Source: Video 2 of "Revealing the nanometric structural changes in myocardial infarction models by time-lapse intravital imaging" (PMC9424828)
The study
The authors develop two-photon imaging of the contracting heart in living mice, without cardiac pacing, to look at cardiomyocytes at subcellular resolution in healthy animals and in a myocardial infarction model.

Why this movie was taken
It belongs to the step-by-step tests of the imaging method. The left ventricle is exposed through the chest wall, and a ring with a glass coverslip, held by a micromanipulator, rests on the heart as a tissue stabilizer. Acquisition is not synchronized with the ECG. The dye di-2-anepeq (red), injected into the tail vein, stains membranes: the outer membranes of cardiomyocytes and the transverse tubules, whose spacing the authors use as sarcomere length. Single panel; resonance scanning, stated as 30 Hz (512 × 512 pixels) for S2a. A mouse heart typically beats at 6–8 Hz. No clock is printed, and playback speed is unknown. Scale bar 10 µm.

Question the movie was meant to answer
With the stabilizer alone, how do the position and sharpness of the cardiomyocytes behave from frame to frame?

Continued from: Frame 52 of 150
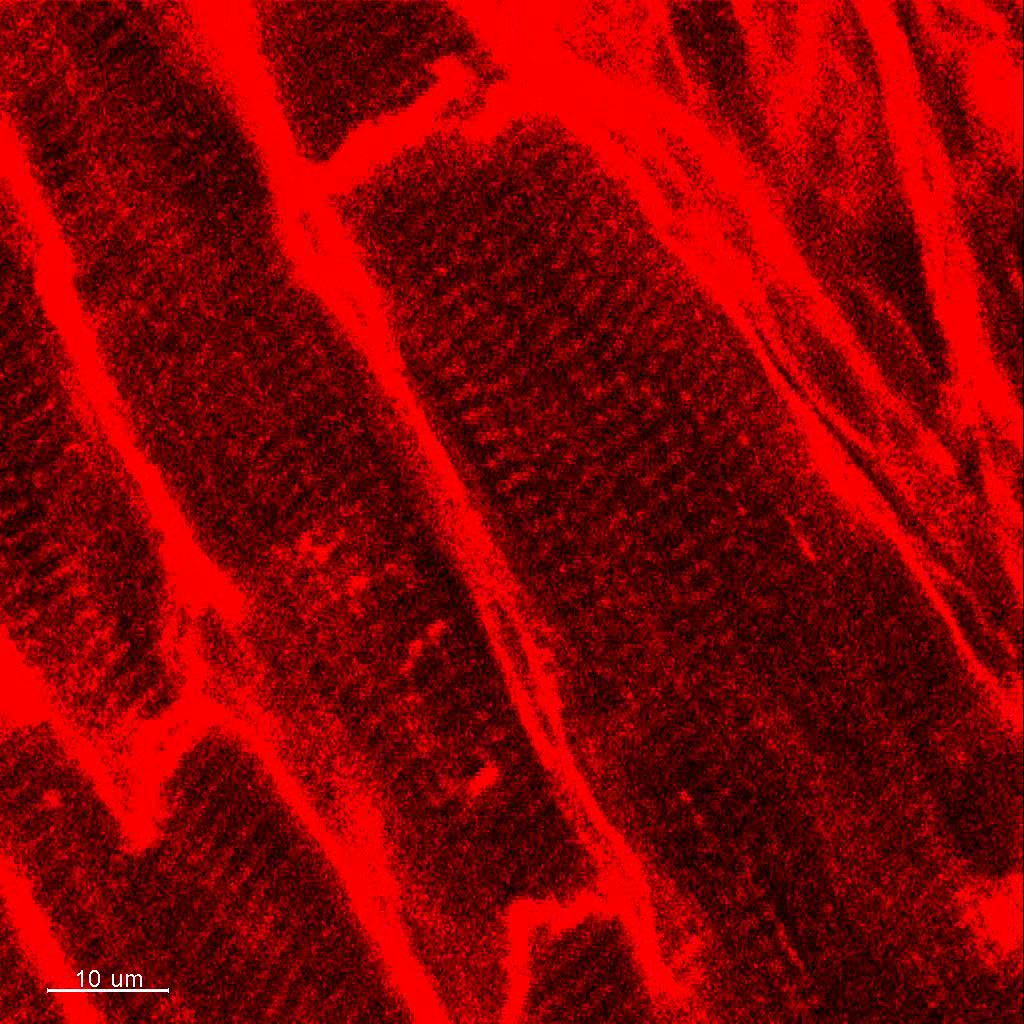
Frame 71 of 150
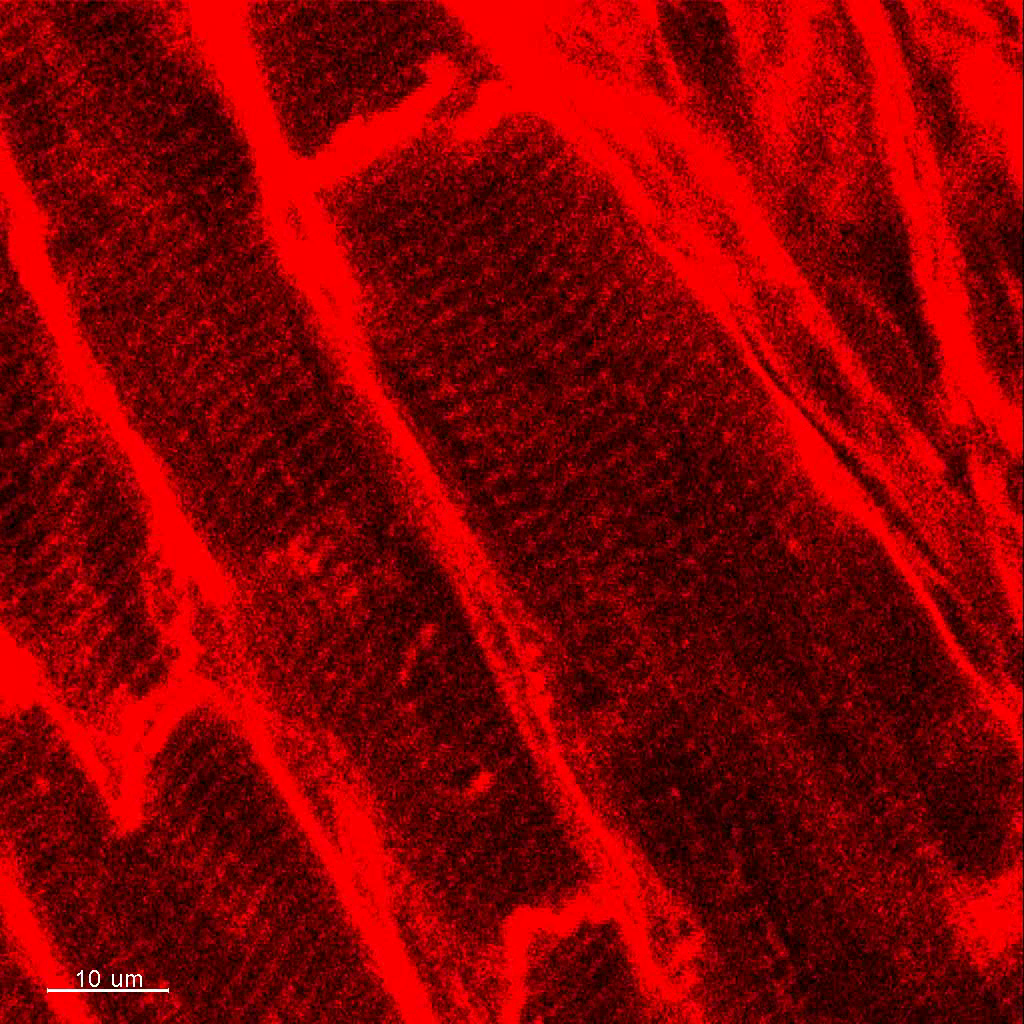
The contraction wave reaches the upper end of the neighbouring cardiomyocyte, and the cell across its outer border contracts in turn. Sarcomeres of about 1.65 µm arrive near the neighbour's upper end at frames 55–56 and are back near 2.1 µm by about frame 59. Crossing some 60 µm took about 11 frames, nominally 160 µm/s. In the outer cell, which ends at the tapered junction, spacing drops from about 2.1 to 1.6 µm around frames 53–56, first near the junction and then higher up. Its shortening hauls the junction about 3 µm toward the upper end and bows the shared border, and the cell relaxes by frames 58–60.

The outer cell shortened several frames after the wave had passed alongside it, so it probably carried its own wave. Spread between cells, or stretch by the contracting neighbour, are possible triggers. The central fibre kept its spacing throughout. Waves in injured rat hearts likewise stay within single myocytes (PMC9842683), so local injury or calcium overload is plausible, though nothing here measures it.

After frame 60 the tissue moves only slightly and tubules sharpen along the middle of the neighbour. No swing appears near frame 62, where a 13-frame repeat would fall.

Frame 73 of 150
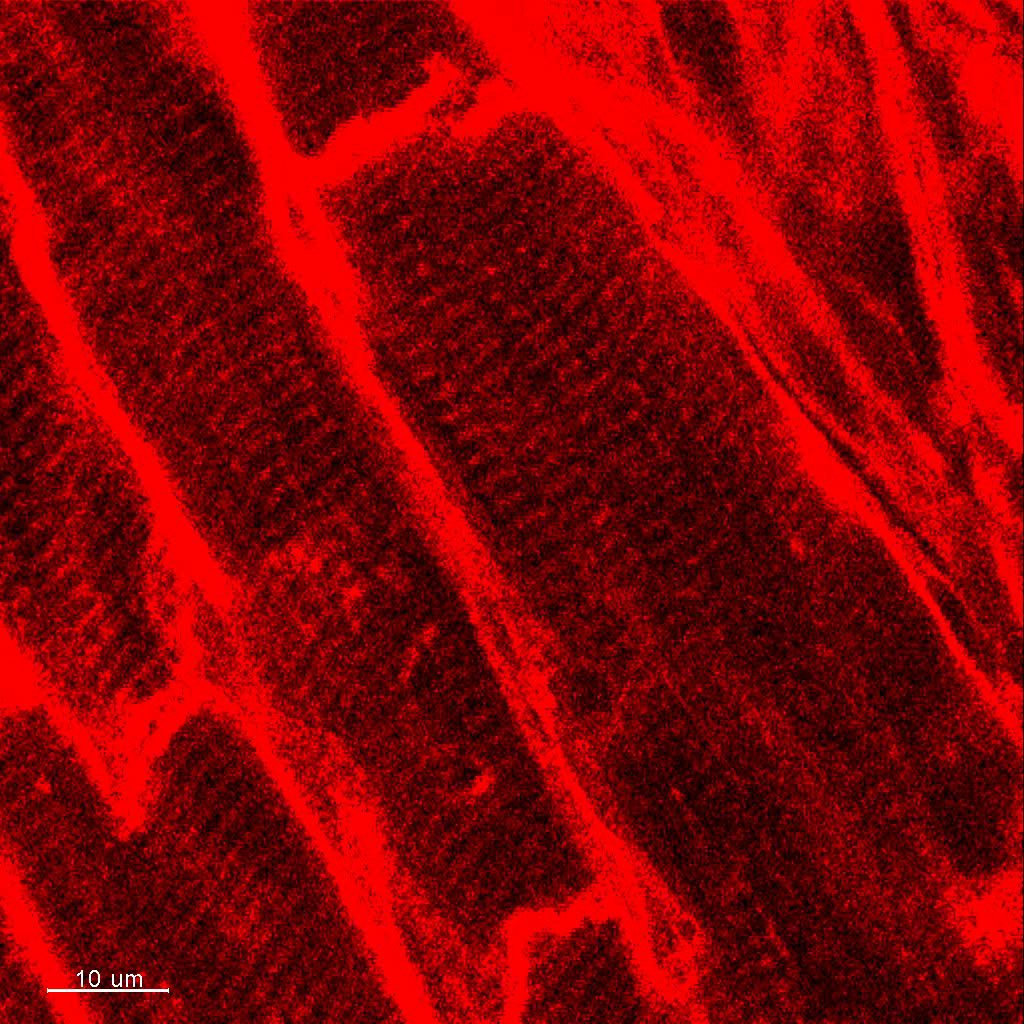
The cardiomyocytes stay in the position they settled into, at nearly unchanged length. The upper disc, the neighbouring cell's far disc and that cell's bright membrane spot all hold to within about 0.5 µm. The tapered junction alongside drifts no more, and tubule spacing stays near 2.1 µm, so sarcomere shortening is not evident.

At true 30 Hz these two steps cover about 67 ms, only half a beat, so they could fall in a quiet phase. But the calm since about frame 60 would span about three beats, too long for a single diastole. Two cells under this same coverslip shortened by about 20% only some 20 frames earlier, so the glass does not simply prevent contraction. More likely these cells are not being activated regularly, or the playback rate differs from 30 Hz.

T-tubules look a little clearer in the upper part of the neighbouring cell, while those in the central fibre's far half remain blurred. That is probably a slight depth or tilt difference, close to scan noise.

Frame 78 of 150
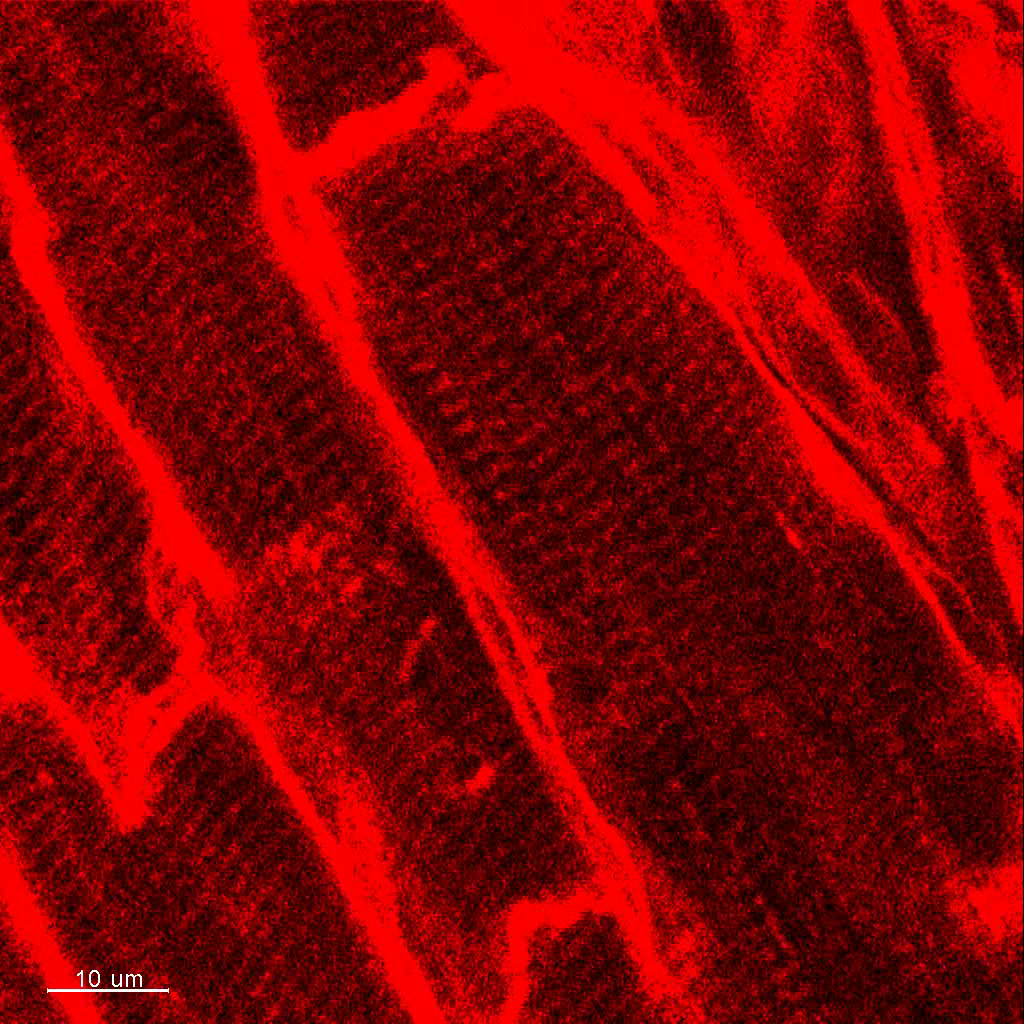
The cardiomyocytes swing sideways and return, nearly repeating the excursion at frames 48–51. The upper disc starts across the fibres at frame 74, peaks about 4 µm out at frame 75 and is mostly back by frame 76. The far disc and tapered junction are about 3–3.5 µm out at frame 75, peak near 4 µm at frame 76, then return. Fast recoil and unchanged tubule spacing favour an outside push over local shortening, and this time no contraction wave accompanies it.

The lag between landmarks grows in proportion to their distance from the upper disc and amounts to almost one frame across the field. A single sheet-like pulse, scanned from the far disc toward the upper one, gives exactly this, so real shear is not needed.

The focal change recurs too: by frame 78 the flank thread and border gap have reappeared, and tubules are clearer in the central fibre but weaker along its neighbour. The same plane probably returns after each push. The two swings are about 26 frames apart, nominally 70 per minute; this would explain the quiet near frame 62, whereas the slides near frames 11 and 24 were only about 13 apart. Breathing remains a plausible guess.

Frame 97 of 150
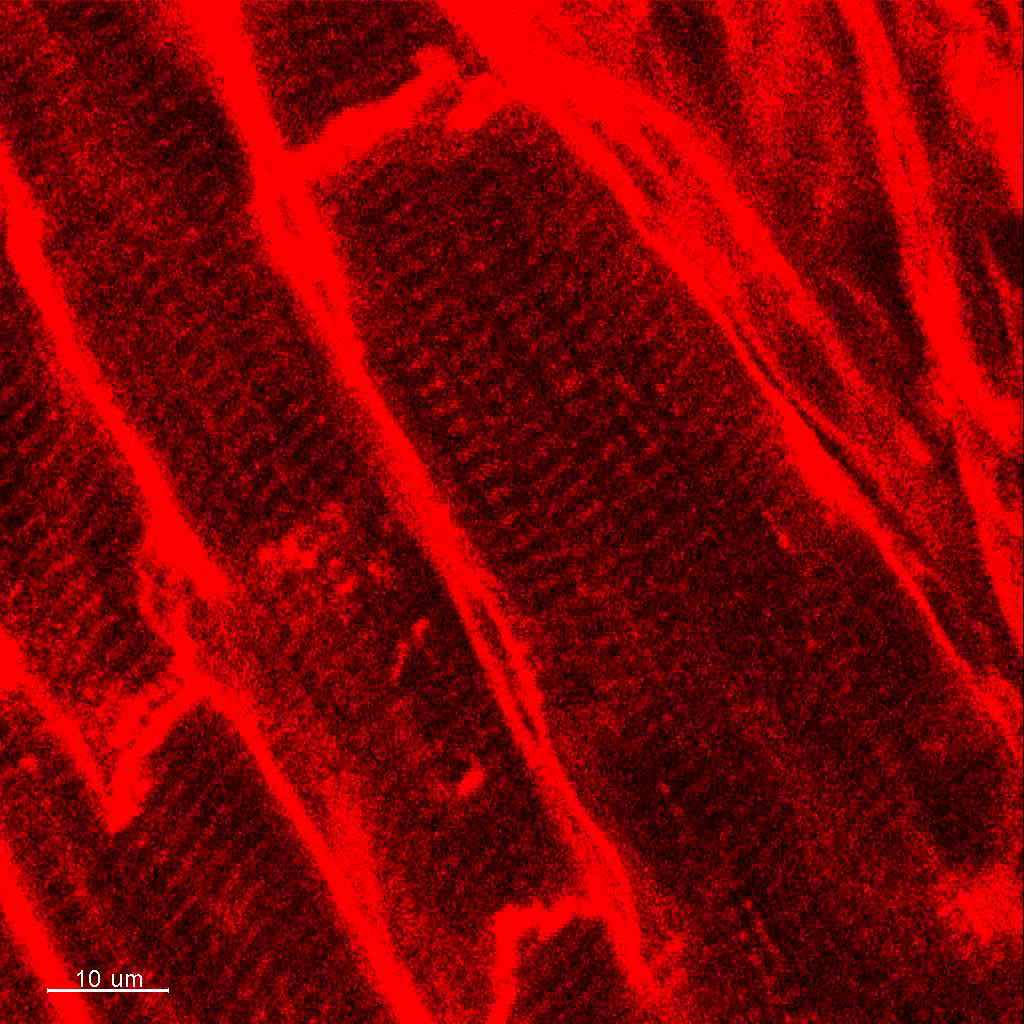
The cardiomyocytes rest almost still, then slide together once at nearly constant length. Their membranes hold to within roughly 0.5 µm through frame 87. Over frames 88–90 the upper disc, far disc, tapered junction and bright spot all move about 1.5 µm, up the fibre axis and across it away from the central fibre's side; they then drift partly back. This repeats the direction of the slides near frames 12 and 25, and again the upper disc goes first, as scan timing would make it. The two discs keep their separation and tubule spacing stays near 2.1 µm, so the wall is being dragged passively rather than shortening.

T-tubules are now clearer in the central fibre's middle, its neighbour and the cells beyond. This differs from the earlier trade-off between cells, so the wall probably lies flatter in the focal plane or moves less during each scan.

The slide comes about 13 frames after the push at frame 75, so intervals of about 13 frames do recur, and slides and pushes may share a driver. Why one event shoves the wall toward the central fibre and back, while another drags it the other way, is unclear.

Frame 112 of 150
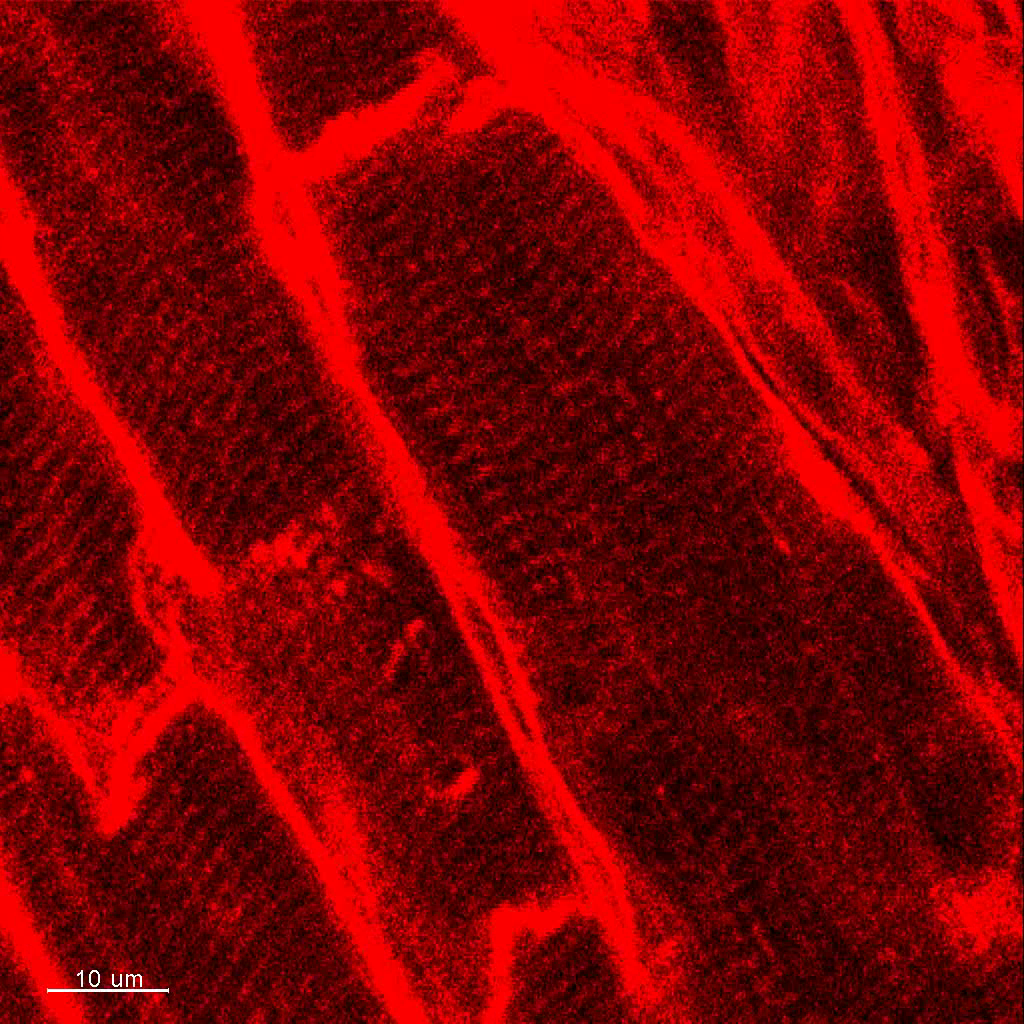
The cardiomyocytes stay close to rest length, and the wall only creeps. Between frames 99 and 107 the upper disc, far disc, bright spot and tapered junction drift together about 0.5 µm across the fibres, away from the central fibre's side, and then stop. Tubule spacing stays near 2.1 µm, so slow passive settling fits better than shortening.

No push or slide appears near frame 101, although both a 13- and a 26-frame repeat of the frame 75 swing might place one there. No distinct focal change follows either, so any regular driver must skip cycles or act too weakly to see, and breathing as its cause remains a guess.

T-tubules stay resolved in several cells. In the neighbour they are clear down to a ragged band of membrane spots beside its border tip, then become indistinct. That band might be an obliquely cut intercalated disc, making my "neighbouring cell" two joined cells. But the contraction wave crossed this level around frames 49–51 without a visible pause, which favours one continuous cell and a band of surface or internal membrane grazed by the focal plane.

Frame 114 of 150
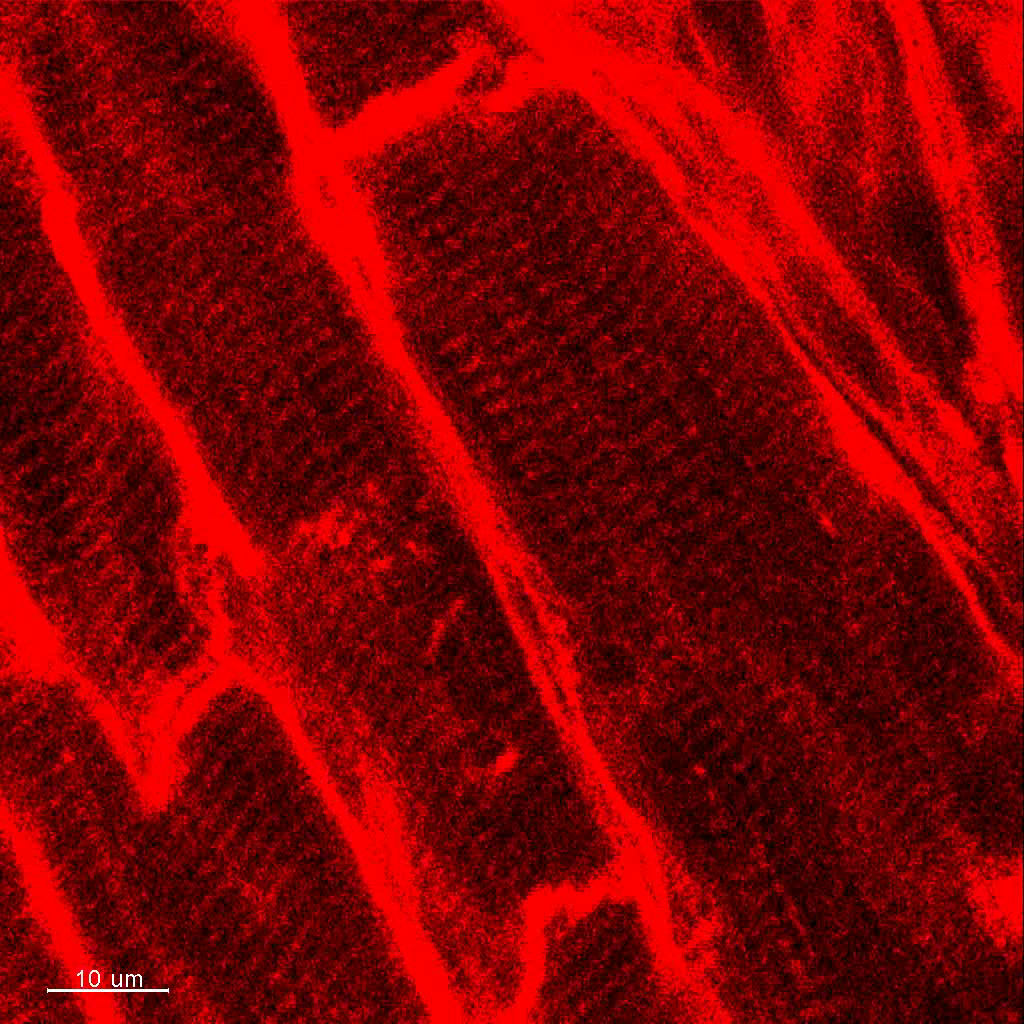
The cardiomyocytes swing sideways again, carried as a sheet at nearly constant length. The push starts at frame 113, when the upper disc moves about 2 µm, the neighbouring cell's spot and tapered junction about 0.5 µm, and the far disc hardly at all. By frame 114 all are 3–4 µm out, almost purely across the fibres toward the central fibre's side. The two discs keep their separation and tubule spacing does not change, so an outside push fits better than local shortening. The upper end leads as before, by the amount scan timing predicts.

T-tubules stay distinct in the central fibre but turn patchier in its neighbour, whose internal thread now looks longer and curved, so the plane has probably shifted.

This swing comes about 39 frames after the one at frame 75 and about 26 after the slide near frame 89. The slides near frames 11, 24 and 89 and the pushes near 49, 75 and 114 thus all fall close to multiples of 13 frames, with nothing visible near 37, 62 or 101. A driver with skipped or ineffective cycles is possible.

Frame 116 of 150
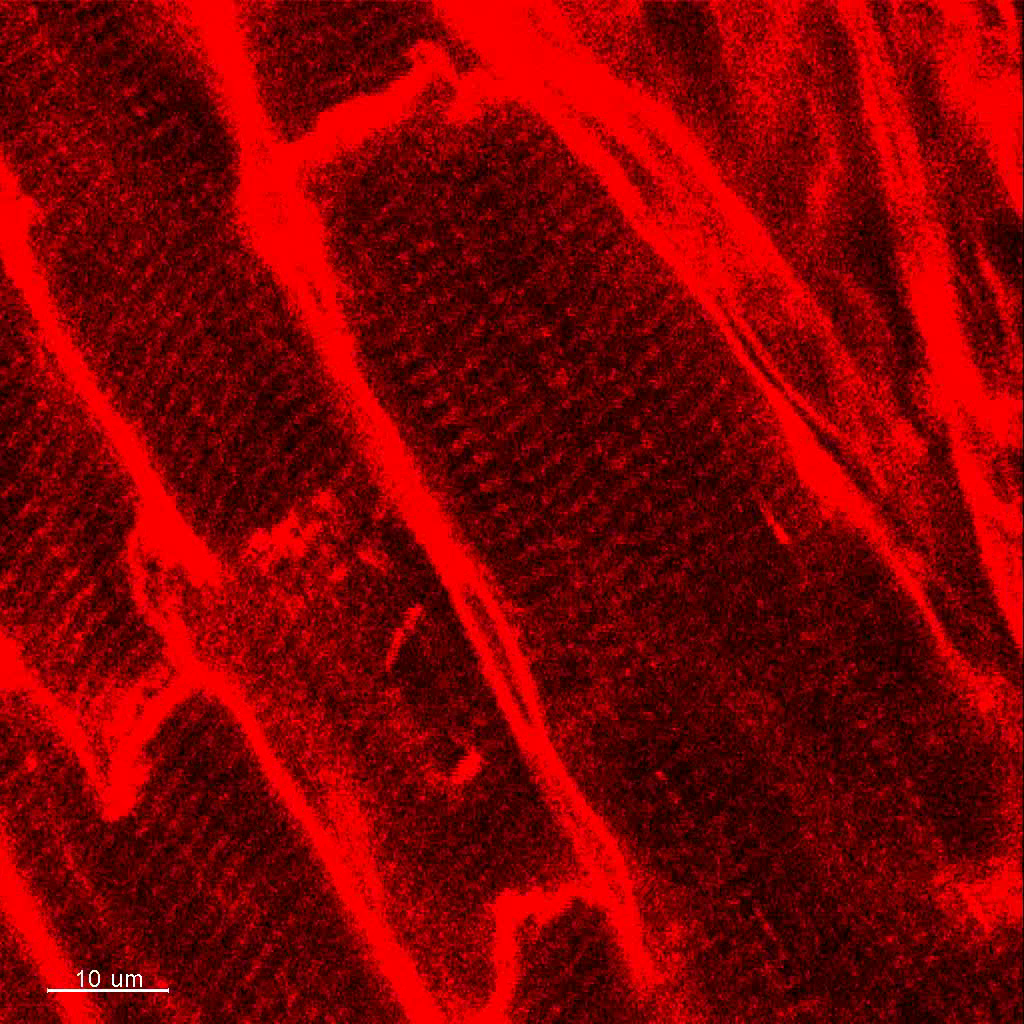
The cardiomyocytes recoil from the sideways push as a sheet and stay close to resting length. The upper disc moves back about 2.5 µm by frame 115 and about 1 µm more by frame 116. The neighbouring cell's spot and the tapered junction recover more gradually, and the far disc hardly moves until frame 116. The discs end at the same separation and tubule spacing looks unchanged by eye, so passive recoil still fits better than relaxation of shortened sarcomeres. This graded lag could come from shear, but also from one quick return recorded line by line toward the upper disc.

As after the earlier swings, the flank thread lengthens and the border gap opens, so the wall again probably returns at a slightly different depth. This time tubules also stay visible in the upper neighbour, weakening the idea that exactly the same plane returns.

Out and back takes about three frames, nominally 0.1 s. A single beat could last that long, but such pushes are too rare to match every beat; a brief breath remains a guess.

